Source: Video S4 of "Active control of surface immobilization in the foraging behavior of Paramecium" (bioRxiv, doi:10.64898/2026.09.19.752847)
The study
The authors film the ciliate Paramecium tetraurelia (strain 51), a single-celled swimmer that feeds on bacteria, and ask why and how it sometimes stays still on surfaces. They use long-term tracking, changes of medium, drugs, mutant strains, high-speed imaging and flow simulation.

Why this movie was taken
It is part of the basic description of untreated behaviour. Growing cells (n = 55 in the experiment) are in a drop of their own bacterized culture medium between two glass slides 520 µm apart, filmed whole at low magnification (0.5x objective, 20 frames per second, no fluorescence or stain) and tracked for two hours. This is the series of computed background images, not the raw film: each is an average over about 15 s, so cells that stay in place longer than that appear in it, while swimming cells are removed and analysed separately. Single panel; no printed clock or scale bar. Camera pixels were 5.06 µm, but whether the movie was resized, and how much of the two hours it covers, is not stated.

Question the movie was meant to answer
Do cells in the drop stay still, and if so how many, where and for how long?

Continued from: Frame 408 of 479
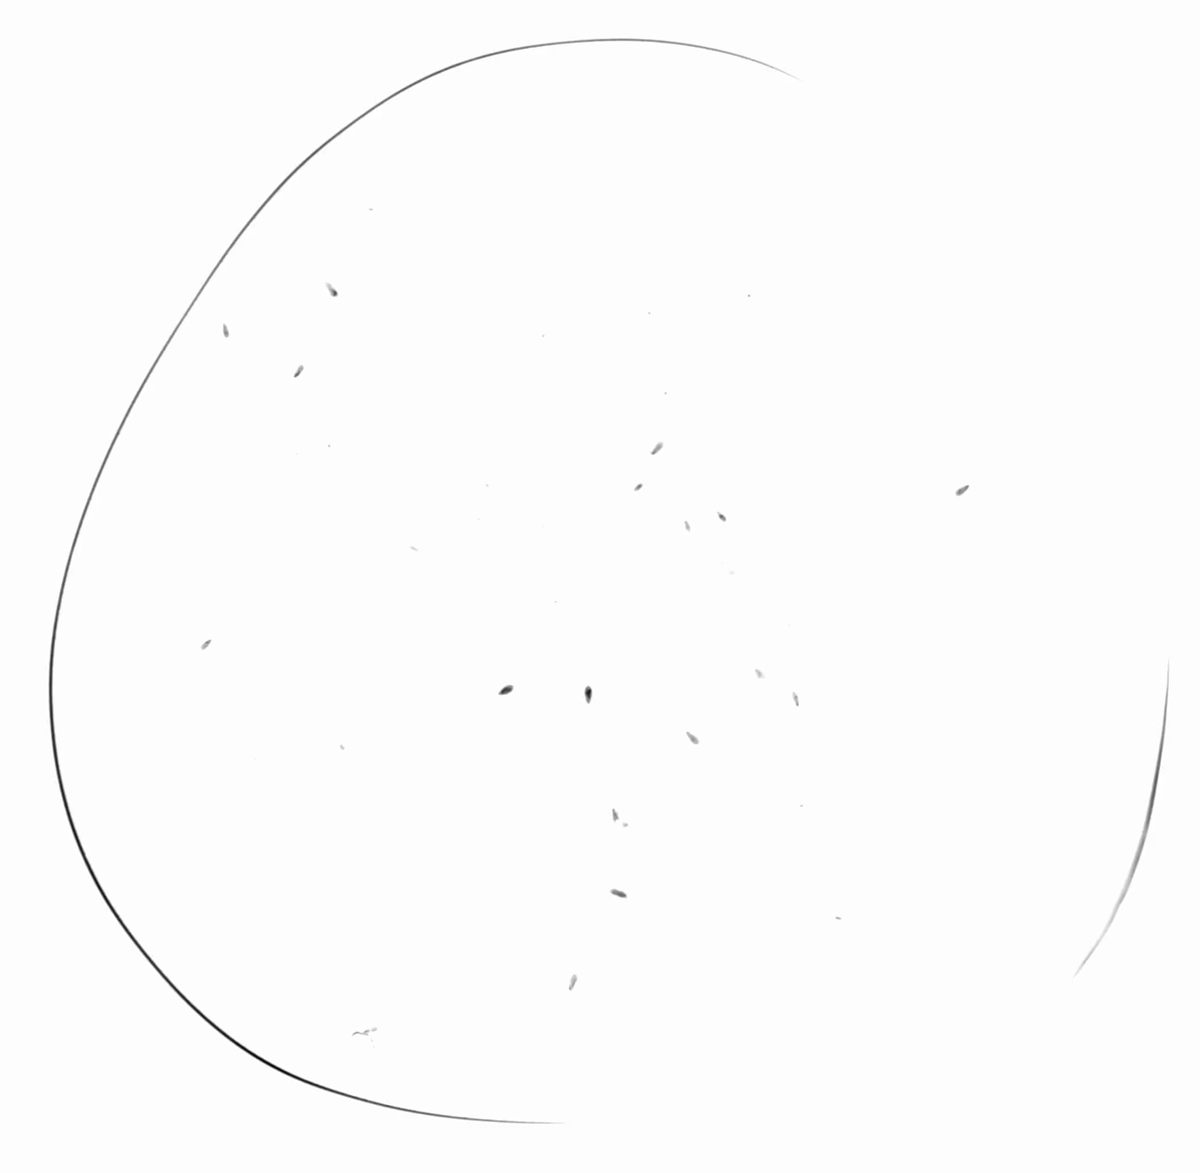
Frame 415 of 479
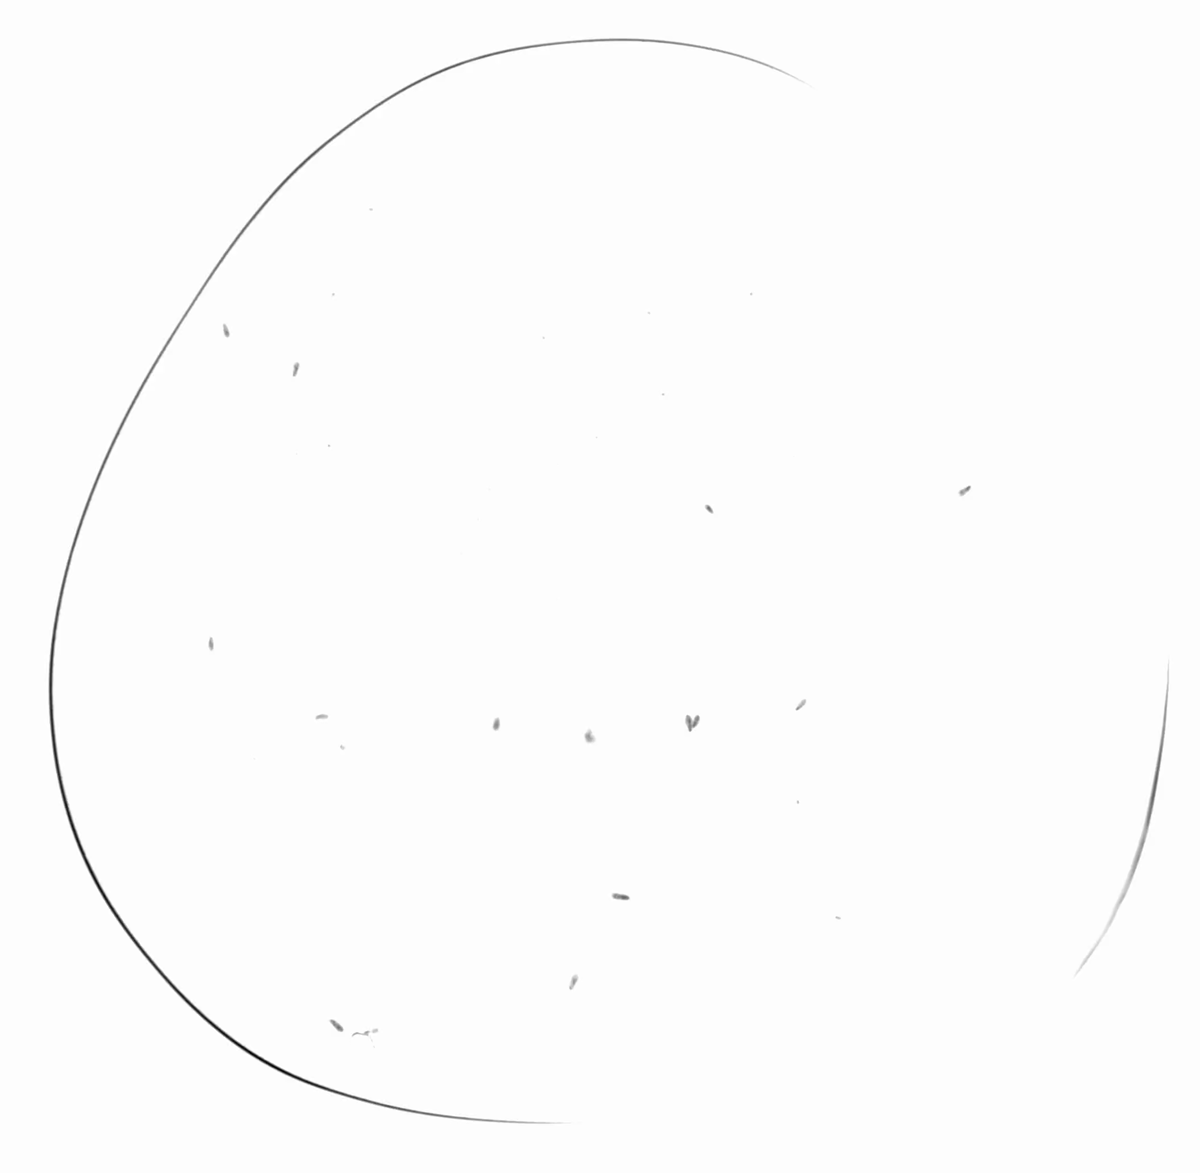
The resting pool shrinks over about 105 s (if averages are consecutive), from roughly 17 occupied sites to 13, as departures outpace arrivals. Losses remain staggered: one dark central cell fades in place, then goes, whereas its neighbour stays, slowly turning, until the last average. A paler, steeper cell then lies about one and a half body lengths away, either the same cell re-anchored or a replacement.

The upper-drop cell shortens into a compact dark spot for at least two averages before leaving. It probably tipped up on one end, which would place its anchor near a pole. A rounded blur near the centre may be a cell spinning through many headings, and a neighbour repeatedly leaves two-limbed traces.

Two newcomers last only briefly, while another near the lower edge, beside a persistent strand, holds.

One correction: at least two of the pale marks thought inert have now turned in place, so they are probably live, weakly moving cells.

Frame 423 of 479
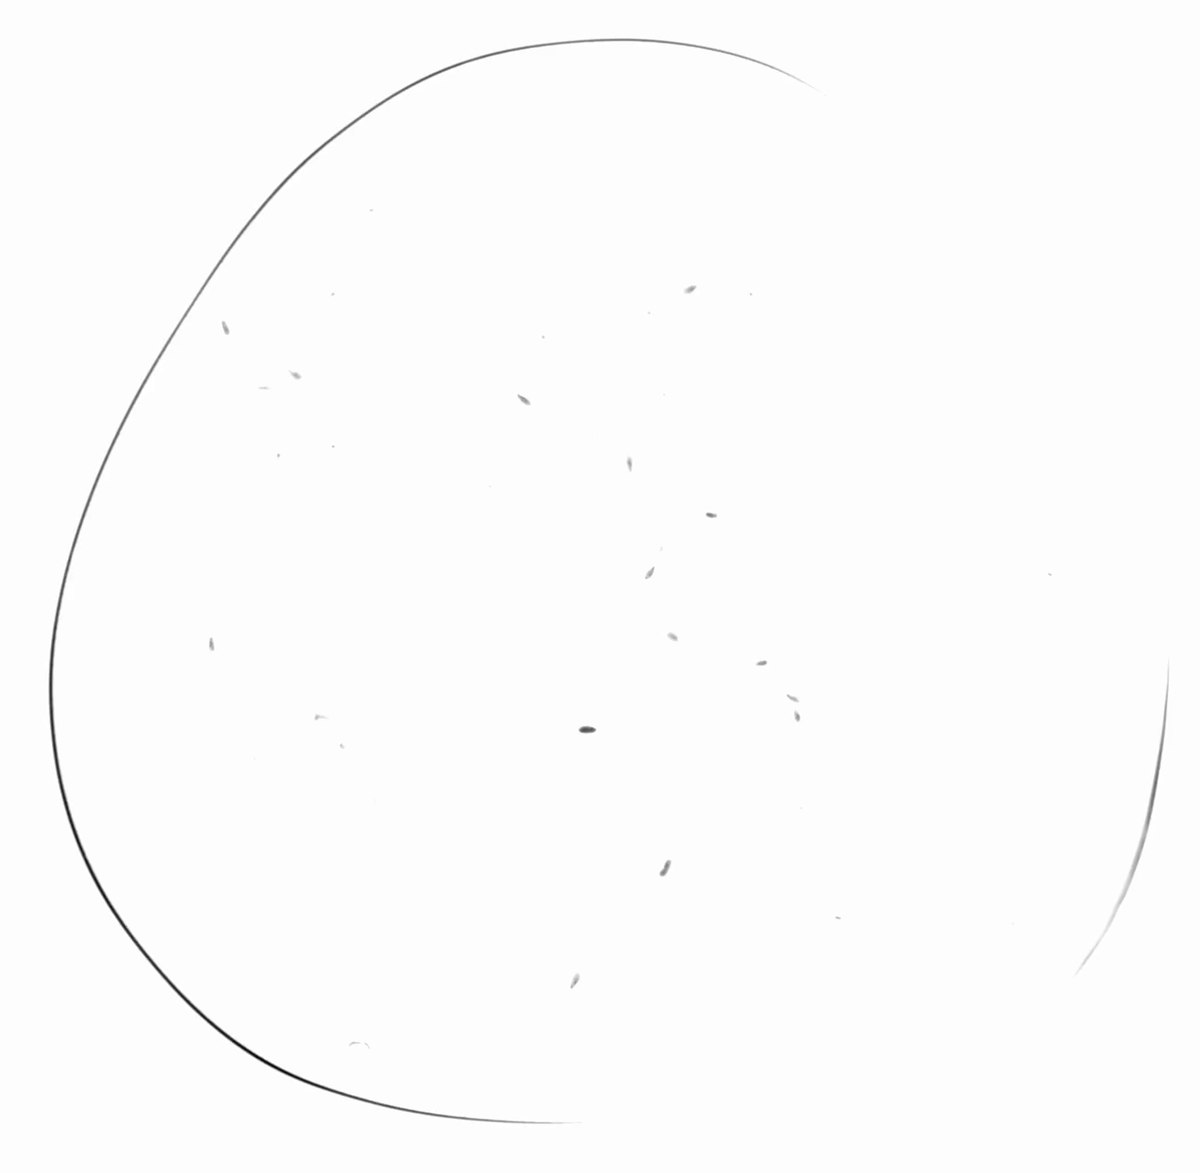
The resting pool swings rather than simply recovering over roughly 2 min (if averages are consecutive): it climbs from 13 to about 16 occupied sites, drops to about 11 near the middle of the stretch as newcomers leave again, then returns to about 16. It also changes character: only two dark, well-settled cells remain, and most of the final recovery is pale marks scattered through the drop's centre and upper half. Some stay equally pale over successive averages, so brief stays alone do not explain them; they may be smaller or on the other glass surface, or not be active cells.

The central dark cell gives the clearest view of anchored turning. Where the rounded blur was, a sharp cell rotates steadily from steep to horizontal over about 105 s, without leaving. Its cilia probably exert a weak, lasting torque about the contact; either fast spinning slowed, or a newcomer took the site.

The other dark cell, lower in the drop, is slightly bent and kept its place and heading for at least 75 s. It appeared a few body lengths from a site just vacated, so a short hop is possible. Elsewhere, the cell leaving two-limbed traces faded and left, and a left-of-centre cell pivoted and shifted before leaving.

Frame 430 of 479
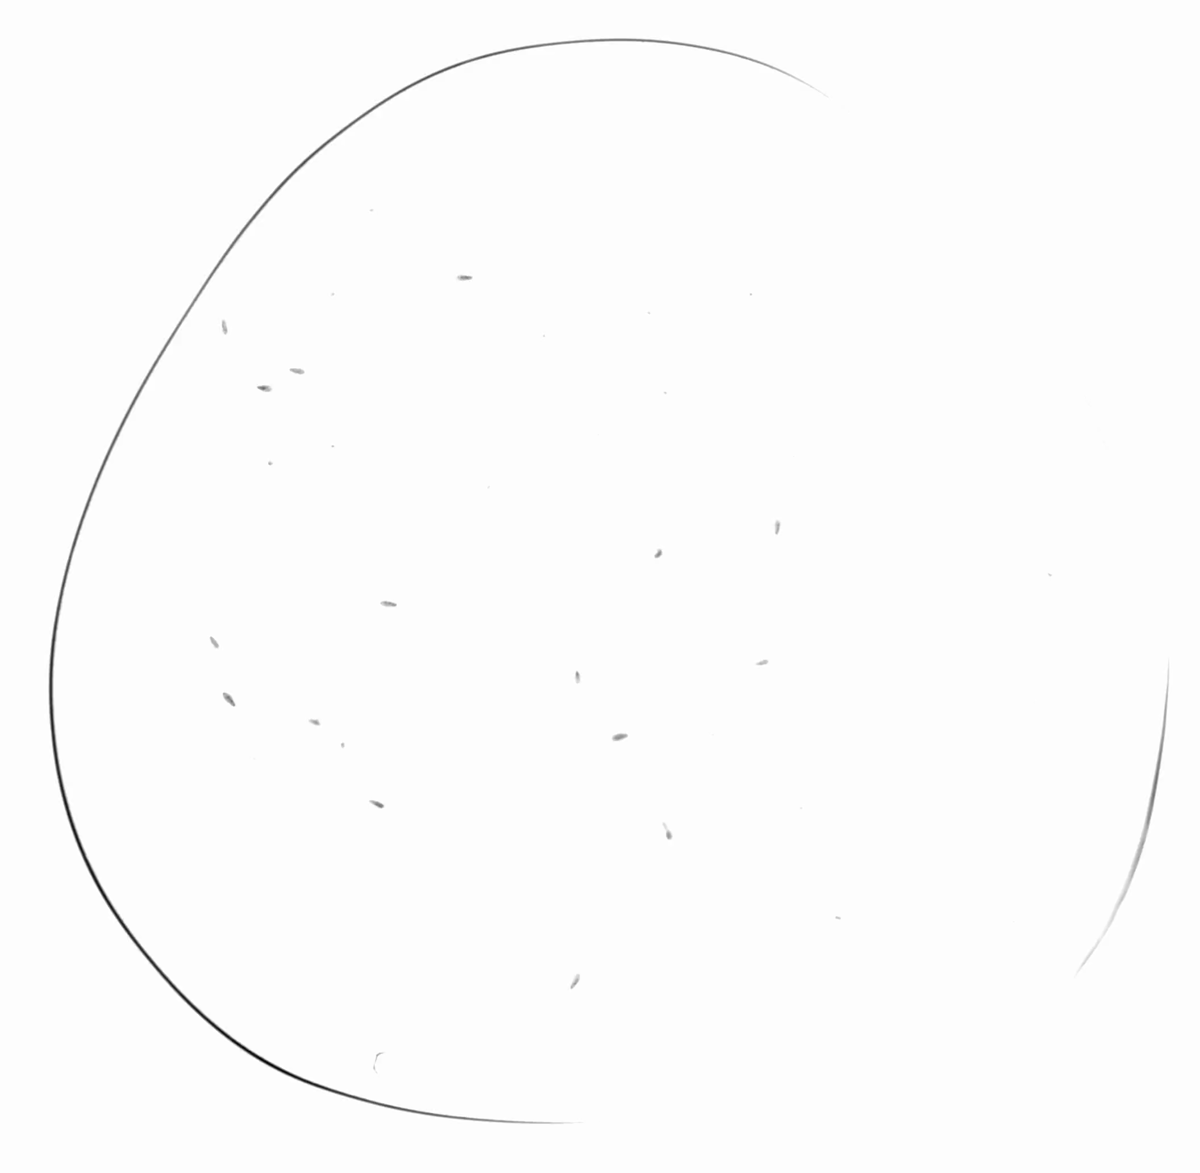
The resting pool stays near 16 cells over about 105 s (if averages are consecutive), but the mid-drop group largely disperses while about five cells settle and hold in the left half. They arrive over several averages, so a shared trigger is still not evident; chance or local food could explain the shift.

Two cells turn in opposite senses: the central dark cell moves on from horizontal by roughly 30°, while a lower-left newcomer swings from nearly upright to nearly flat. That argues against one drop-wide current turning them. Cells with the same ciliary handedness anchored to opposite glass surfaces could do this, but the surface is not visible.

Both long-staying dark cells finally give up their places. The lower one blurs to a trace, and a cell then appears one to two body lengths away with two end-to-end lobes and a waist between them. The departed cell was bent and faintly narrowed at mid-length, so this is probably the same cell re-anchored, perhaps beginning crosswise division. The central one is replaced by a paler cell about a body length off; slip is likely, replacement possible. A mid-drop cell again shortens to a compact spot before leaving, which supports tipping up on one end.

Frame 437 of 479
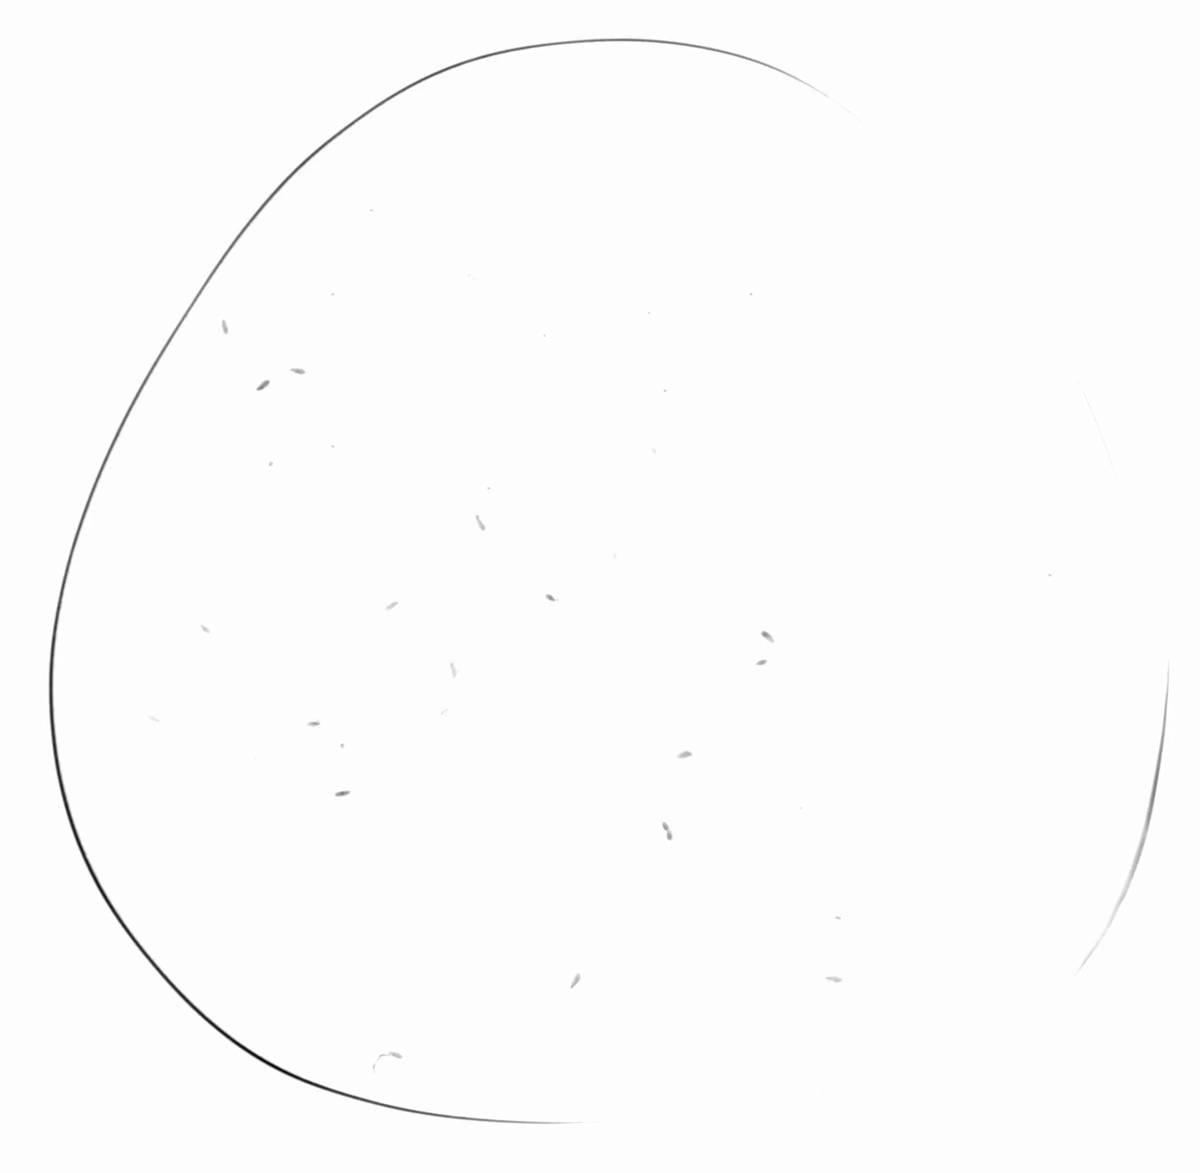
The resting pool swings more widely here: it swells to about 21 occupied sites, nearly two-fifths of the cells, falls to about 14, then partly recovers to 16 or 17, several of them pale. About eight sites empty within roughly 30 s (if averages are consecutive), including the whole mid-drop group that had just formed, and two upper cells change heading in the same window. A local disturbance could have stimulated several cells, but two or three sites empty in an average interval and many other cells stayed, so a cluster this size needs no shared trigger and independent releases can still explain it.

The darkest newcomer holds one heading for three averages, then a similar cell appears about two and a half body lengths away, roughly along its axis, turns nearly horizontal and pales. A short glide and re-anchoring is likely. The upper-drop cell swings steep before leaving.

The lower-drop cell with two end-to-end lobes keeps its waist, place and heading for about seven averages. Two positions averaged together would not stay so constant, and both lobes together are barely longer than one ordinary cell, so it is unlikely to be two full-sized cells end to end. A cell in crosswise division is the more likely reading, though no separation is seen.

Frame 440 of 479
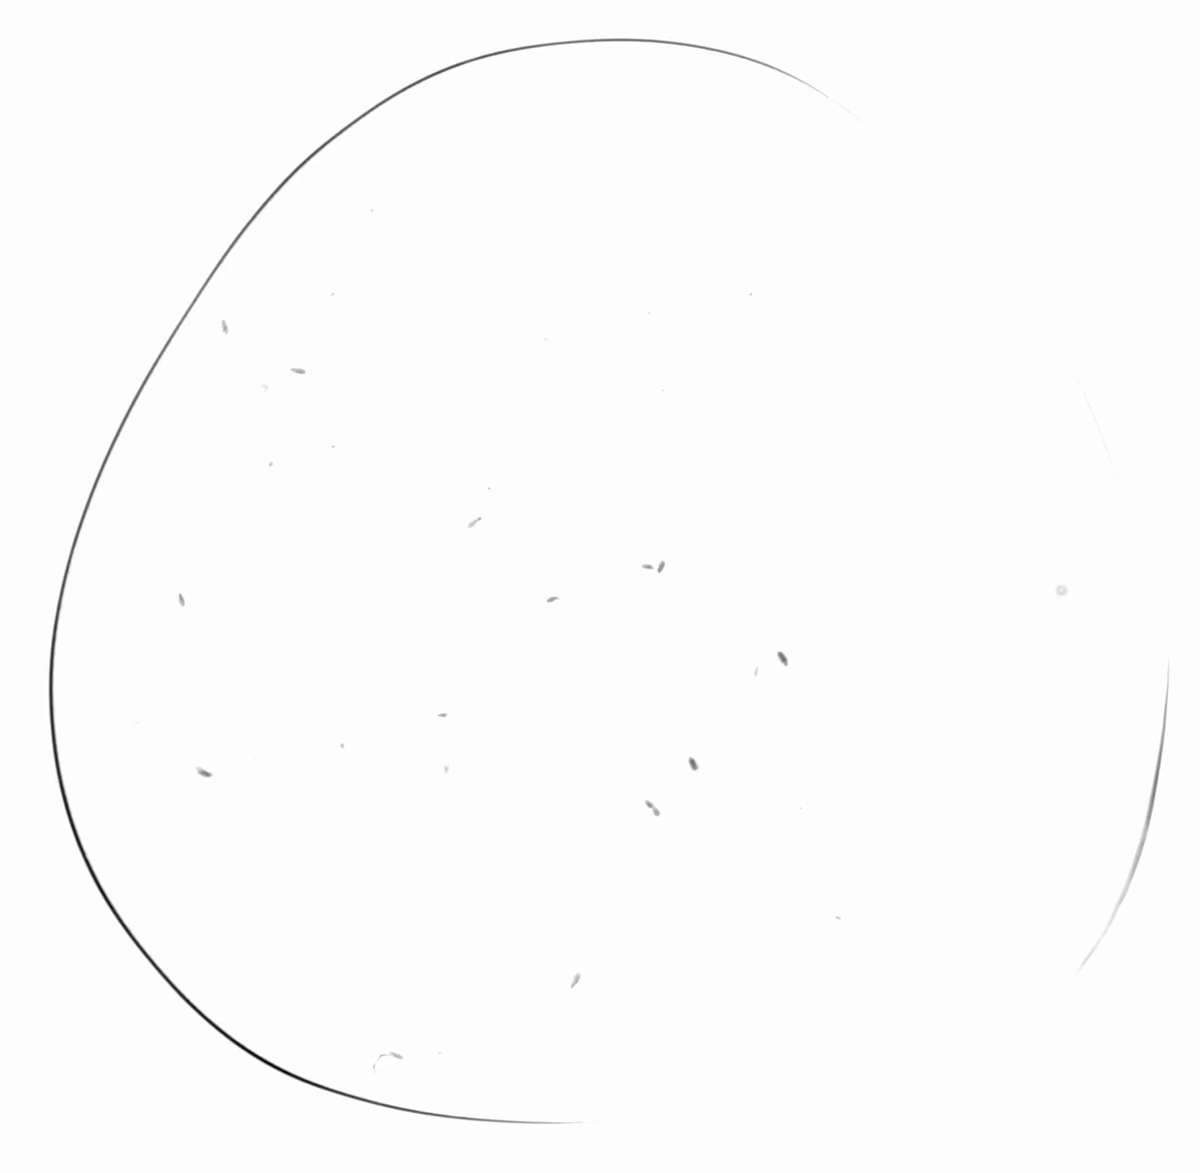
The two-lobed cell in the lower drop moves and turns as one body, which supports cell division. It holds its waisted shape and place for two averages, then appears about a body length away at a shallower angle with both lobes intact and still barely longer than one ordinary cell. *Paramecium* divides crosswise, giving such a waist, and well-fed cells can divide about every 6 h (PMC8208649), so a divider among 55 growing cells would not be surprising. A single cell with an unusually pale middle remains possible, as no separation is seen.

Around it, exchange stays fast over about 45 s (if averages are consecutive), leaving about 15 occupied sites. Two neighbours in the left half leave in the same interval, while a new close pair settles near the centre. A rounded, ring-like blur appears in the otherwise nearly empty right third of the drop, probably a cell spinning on the spot. Several anchored cells swing through new headings, including the dark upper-left cell, which steepens before fading to a trace. Another lower-drop cell alternates between pale and nearly horizontal and dark and steep, shifting by less than a body length each time. Its paleness is therefore temporary, probably from movement within an average, rather than a sign of steadily tightening hold.

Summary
*Paramecium* cells here alternate between swimming and resting, probably held at the glass while some cilia keep beating; anchors, cilia and feeding currents are not visible. If averages follow one another, 479 of them span about two hours, and the annotated stretch (388–440) runs from roughly 97 to 110 min.

The resting pool there stays at about 11–22 sites through continual exchange. It loses dark, well-settled cells near 100 min (399–402), refills by about 102 min (408), dips to 13 by 104 min (415) and to about 11 near 105 min (420–421), then recovers. It peaks at 21–22 around 108 min (431–433), before about eight sites empty within roughly 30 s. Two or three sites empty per average, and the losses are no more bunched than chance predicts, so each cell probably controls its own stay; a shared disturbance is not needed. Many settled cells pivot, and several probably slip or hop one to three body lengths before holding again. From about 107 min (429) to 110 min (440), one two-lobed cell is probably dividing.

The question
Yes, untreated cells stay still, and this is clear: every average in the stretch shows settled cells, and departures and turning show that many are alive. About 11–22 of 55 sites are occupied at once (roughly 20–40%), an upper estimate if some pale marks are debris. This is a late, low phase: over the whole file the count climbs from a few sites to about 40 (nearly three-quarters of the cells) at roughly 40–45 min, then falls to about 15 by 82 min and stays near 14–18 on average. The earliest counts are less certain because cells are faint there.

They rest mainly in the drop's interior, rarely near the liquid edge, and few use the right third late in the stretch, where a probable spinning cell appears at 440. Stays are very uneven: a typical site is held for about 45 s, and about one in ten lasts roughly 4 min or more. Pale marks near the left edge (from 391) and low in the drop (from 399) are still there at 440 and go only after about 17 min, having slowly turned, so both were probably live cells. Identity through close encounters, exact duration and which glass surface remain unresolved.

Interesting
1. Anchored pivoting, in opposite senses (423–430). Cells may be held at one point, perhaps near a pole, with unbalanced ciliary thrust turning them; opposite senses could mean opposite glass surfaces. Pivoting is fairly certain, the mechanism is not, and the beating itself might press cells to the glass without any adhesive grip. Test with high-speed side-view imaging of cilia and tracer beads.

2. Possible division while settled (429–440). The waisted cell holds one heading for about two minutes, then shifts and turns as one body, so dividing cells may still settle. Both lobes together are barely longer than one ordinary cell, which argues against two full-sized cells end to end. Moderately likely; a cell with a pale middle remains possible. Test by following the raw film to separation, with a nuclear stain in parallel cells.

3. Two kinds of resting. Some pale cells hold for minutes and turn slightly, while many dark cells leave sooner. This could reflect different physiological states or grip, or just focal depth; contrast also rises along the left liquid edge and falls along the right one during the stretch, so darkness is a poor guide across place and time. Low confidence. Test by tracking individuals, comparing stay-length distributions with a single-rate model, and focusing on each surface separately.

